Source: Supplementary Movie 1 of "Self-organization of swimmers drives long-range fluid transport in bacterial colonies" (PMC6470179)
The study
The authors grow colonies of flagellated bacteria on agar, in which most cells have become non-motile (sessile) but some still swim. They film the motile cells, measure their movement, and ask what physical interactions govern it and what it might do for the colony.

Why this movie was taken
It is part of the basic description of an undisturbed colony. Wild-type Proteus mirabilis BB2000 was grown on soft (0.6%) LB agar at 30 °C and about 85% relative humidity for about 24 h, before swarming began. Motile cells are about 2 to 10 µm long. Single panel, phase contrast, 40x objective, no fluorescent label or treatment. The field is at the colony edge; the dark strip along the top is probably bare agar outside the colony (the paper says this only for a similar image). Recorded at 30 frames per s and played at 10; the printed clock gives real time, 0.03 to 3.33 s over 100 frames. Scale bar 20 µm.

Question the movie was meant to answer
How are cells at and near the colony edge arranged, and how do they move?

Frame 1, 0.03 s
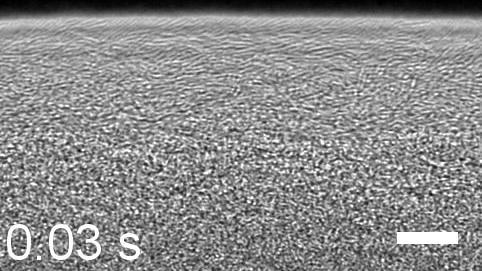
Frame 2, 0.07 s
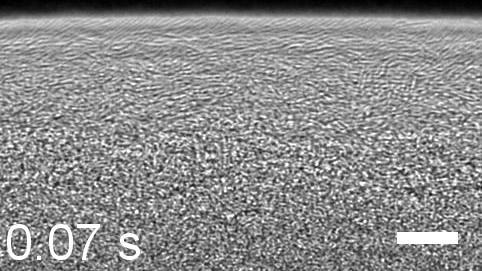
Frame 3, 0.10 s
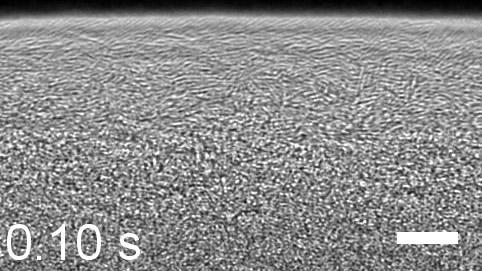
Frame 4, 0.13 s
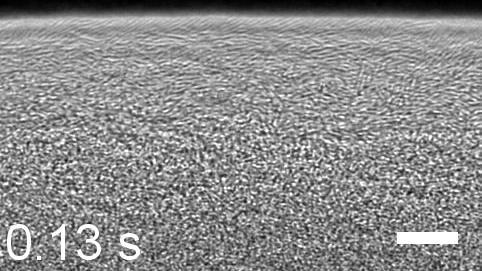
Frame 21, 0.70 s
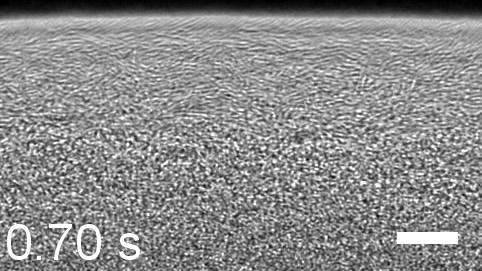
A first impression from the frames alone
A weak movement opposite to the rim stream persists behind it, so the colony edge may hold two counter-directed lanes. The notes record a net bias opposite to the rim stream in nearly every frame pair. It occurs at the same moment as the rim flow, which excludes stage drift. A lone wall-following population would explain only the rim. A lasting second lane suggests self-organisation: a fluid return current, swimmers turned back by the shear, or cells sorted by swimming direction. Two adjacent opposed loops could move solutes or material around a colony much faster than diffusion. The direction is supported by the frames. Its speed, and whether cells or fluid carry it, are not resolved.

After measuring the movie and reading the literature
Counter-moving lane behind a bacterial colony's edge stream
In this colony, movement behind the fast one-way stream of bacteria at the edge is weakly biased the opposite way; this is real, and it is the main result of the paper the movie came from.

The first reader saw a weak movement opposite to the rim stream at about 16-60 µm behind the margin of a Proteus mirabilis colony. It is there, in this one colony. Comparing consecutive frames along the flattened edge, with the still background removed, the outer 6 µm move right in all 99 pairs at about 30 µm/s. Behind it the bias is leftward in 85 of 99 pairs at 16-25 µm, 97 of 99 at 35-45 µm and 99 of 99 at 45-60 µm, fading beyond. Shuffled frames give nothing, and the background does not shift. The bias holds across the width and throughout the movie.

Two measurements limit it. Over two frames the bias is absent at 16-25 µm (42 of 98) and weak at 45-60 µm (70 of 98), so single features were not followed. Averaged optical flow is slightly positive at 16-32 µm and only -0.4 to -1.7 µm/s at 32-60 µm.

The same measurement finds opposed lanes clearly in one E. coli movie and one P. mirabilis drop, and only at 15-20 µm in B. subtilis. Smooth-swimming B. subtilis has no strong rim stream, though a small opposite bias at 5-15 µm means the control is not a clean zero. The movie of labelled cells cannot decide, because the edge is not visible.

The finding is the paper's own headline: a clockwise outer ring about 10 µm wide and an inner ring, 20-40 µm wide, where cells swim both ways with a weak counterclockwise bias and a net speed near 1 µm/s. Fig. 1d plots the profile that I recovered. Beads and dextran travel counterclockwise in the inner ring, beads at about 30 µm/s at peak. In a drop, bead speed peaks near 20 µm behind the edge. Stopping motility in part of the outer ring made beads accumulate there and lowered the cell bias from about 1.19 to 1.04. So the question the reader left open, cells or fluid, is answered by the paper and not by this movie: the outer ring drives a fluid current, and cells show a slight bias along it. That this bias is a response to shear is the authors' suggestion.

Opposed layers were known in small droplets, according to the source without a preferred handedness. The observation is confirmed and the two-lane reading supported, but both were published with this movie. The possible shallow start of the bias did not pass its two-frame test. I find nothing established beyond the paper, and the score is low.

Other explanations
(1) Artefact of drift, fixed background or halo, about 1%. For: small bias on strong fixed texture; lost by lag 2 at 16-25 µm. Against: opposed signs in the same frames, survives background removal, null when shuffled, fades by about 66 µm, recurs in other movies. (2) Cells turned back or sorted at the edge without a fluid current, about 3%. For: cells meeting the edge mostly turn clockwise (Fig. 3). Against: tracers go counterclockwise and stopping the outer ring removes most of the cell bias. (3) Ordinary counter-rotating layer of a small confined droplet, about 1%. For: known in droplets under about 100 µm. Against: the authors say those lack a chirality bias and two-way nematic order.

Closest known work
PMC6470179 (source, opened): same movie, same two lanes, same directions, plus tracers, tracking and deactivation. Left as new: nothing established; only an unsettled hint that the bias of fast movers starts at about 16 µm. PMC9633063 (opened): long-range transport in canals of non-flagellated P. aeruginosa colonies; cites Xu et al. 2019; no opposed edge lanes in the passages read. PMC6203773 (opened; no passage matched the searched words): abstract describes B. subtilis vortex lattices between pillars, no colony edge. Wioland 2013 and Lushi 2014, counter-rotating layers in small droplets, were not opened, only read as cited.

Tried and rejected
Dense optical flow on background-removed frames gave the wrong sign at the rim (-28 µm/s), failed its positive control and was discarded; the raw-frame version passed. Lags 2 and 3 do not confirm the bias at 16-25 µm and only weakly at 25-60 µm. Movie 2 pair counts were redone with chance correction, but the edge cannot be placed. Drift, duplicate frames and shuffled-frame nulls did not explain the signal.

